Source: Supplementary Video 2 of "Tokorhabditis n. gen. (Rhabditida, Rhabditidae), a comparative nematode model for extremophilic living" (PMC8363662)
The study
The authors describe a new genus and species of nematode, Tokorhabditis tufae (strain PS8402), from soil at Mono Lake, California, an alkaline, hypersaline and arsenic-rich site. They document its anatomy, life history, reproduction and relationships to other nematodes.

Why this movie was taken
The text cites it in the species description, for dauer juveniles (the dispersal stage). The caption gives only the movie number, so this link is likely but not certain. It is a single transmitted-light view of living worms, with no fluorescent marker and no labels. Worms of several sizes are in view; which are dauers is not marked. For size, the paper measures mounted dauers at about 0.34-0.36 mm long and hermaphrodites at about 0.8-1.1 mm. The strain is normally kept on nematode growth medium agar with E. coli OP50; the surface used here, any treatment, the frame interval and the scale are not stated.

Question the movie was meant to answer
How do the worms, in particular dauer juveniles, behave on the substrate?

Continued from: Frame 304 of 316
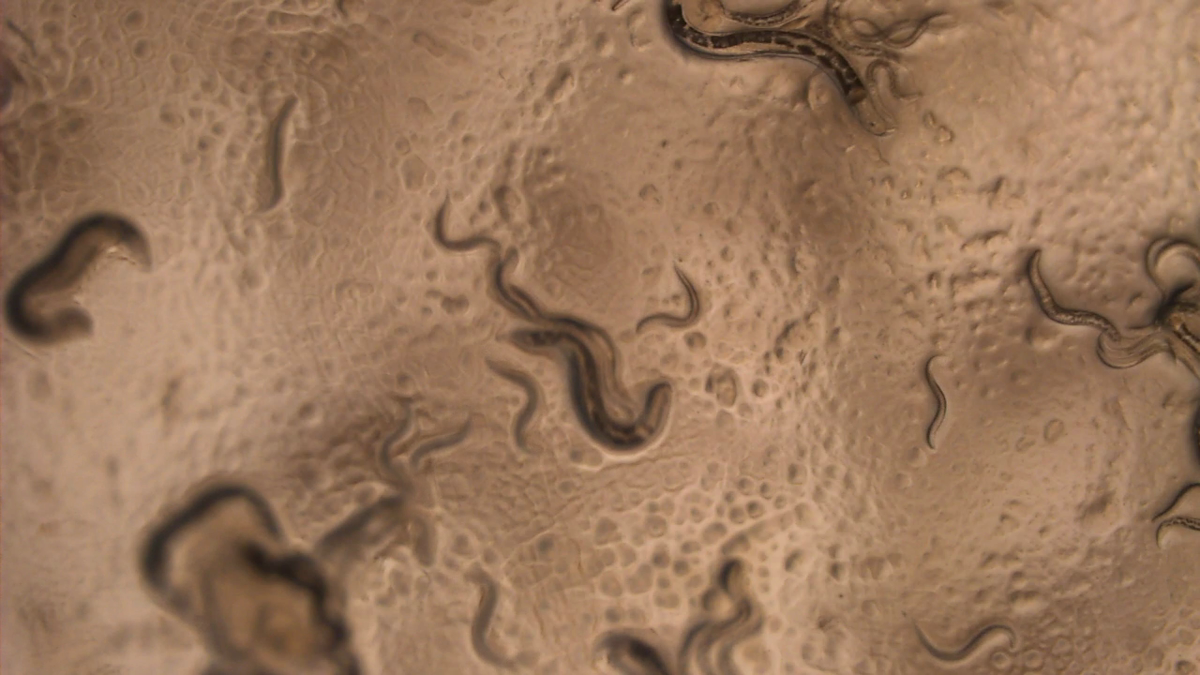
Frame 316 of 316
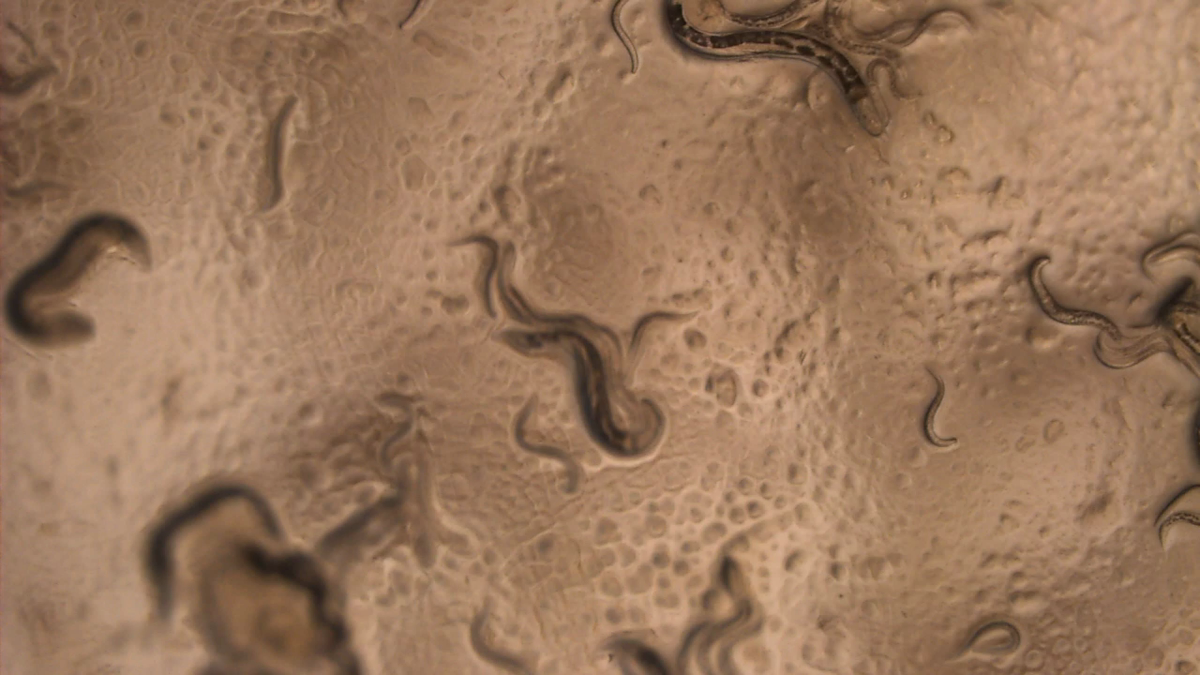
Juveniles are still converging on the central stout worm as others leave, so the movie ends with contacts turning over. The one to its right continues forward until its leading end reaches the stout flank, so the curve I thought might be only a half-wave became a real approach. The juvenile that met the lingerer's tip slides beside it toward the stout worm, its leading end staying distinct, while the last crosser crawls away in an S. The stout worm folds its lower end tightly against its trunk, possibly in response to touch.

Near the lower right, a juvenile curls into an almost closed loop, probably starting an omega-like turn. Others enter from the upper and left edges, and the nearly straight worm remains quiescent.

Across the sampled frames, slender worms crawl, turn and make mostly temporary contacts, without clear nictation. Because dauers are not identified, this does not show that they cannot nictate, nor does it separate attraction from film-guided encounters.

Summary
*Tokorhabditis* worms crawl by alternating dorsal and ventral muscle contraction against a pressurised body. The surface film probably supplies grip, so the body threads through nearly stationary bends (clearest at frames 101–112). The frame interval is unknown, so times are frame numbers only.

Slender worms, probably juveniles including some dauers, crawled throughout. They also reoriented: one reversed course through an omega-like turn by frame 76, and another made a U-turn back to the central stout worm by frame 101. Neighbours often travelled together: a contact at 137 brought three worms side by side by 150, with a fourth following, and one peeled off again by 181. Alignment was not inevitable, since two neighbours parted at 112 and kept separating.

Most contacts with stout worms were temporary. Juveniles entered and left the lower-left group (164–219) and crossed the central worm's upper end (235–304). One slender worm lingered there, extending past the stout tip by 219, sliding back by 235 and staying as others passed. The stout worms kept their trunks anchored and mainly flexed their ends. One slender, nearly straight worm stayed in place, with small end bends earlier in the movie and no visible movement after about frame 200.

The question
The movie answers partly. It shows how slender worms behave on the substrate: they crawl by undulation, turn deeply (76, 101), travel alongside others (150), and repeatedly join and leave larger worms (219–316). One slender worm instead remains quiescent (compare 1, 150 and 316). The crawling fits the description of two sister species, whose dauers are said to move actively around on the substrate (PMC9400524).

It does not show which behaviours belong to dauers. Several free slender worms are a little under half the length of the central stout worm, which could fit dauers beside a small adult but also other juveniles. I saw no clear nictation; the arched end at frame 76 belonged to a worm that had crawled away by frame 89. Blur, uneven ground and the short, unscaled view mean this does not show that dauers cannot nictate. Attraction also remains unseparated from film-guided encounters.

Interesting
First, stout worms stay anchored while slender worms move along, beneath or beside them (150, 219, 316). They could be gravid, ageing or dying adults; this species bears live young (PMC10325857), so some visitors could be offspring. The ends they flex most, at least in the upper and central worms, lack dark gut and are probably heads, so they are alive. The anchoring is clear; its cause and the family link are uncertain. Isolating stout worms, imaging their uteri and counting young would test this. Comparing visits to live worms, dead worms and inert fibres would test attraction.

Second, the nearly straight worm barely moves although neighbours reach it (89). It could be in dauer quiescence, moulting or sick. Its persistent stillness is clear, but contact strength and stage are unknown. Examining its mouth and cuticle, then applying calibrated touch, would help.

Third, slender worms align and travel together (61–164). I am confident of the alignment, but less so of the mechanism: capillary forces and mechanical contact are probable, with touch-guided steering possible. Varying film thickness and comparing anaesthetised or mechanosensation-impaired worms would separate these.

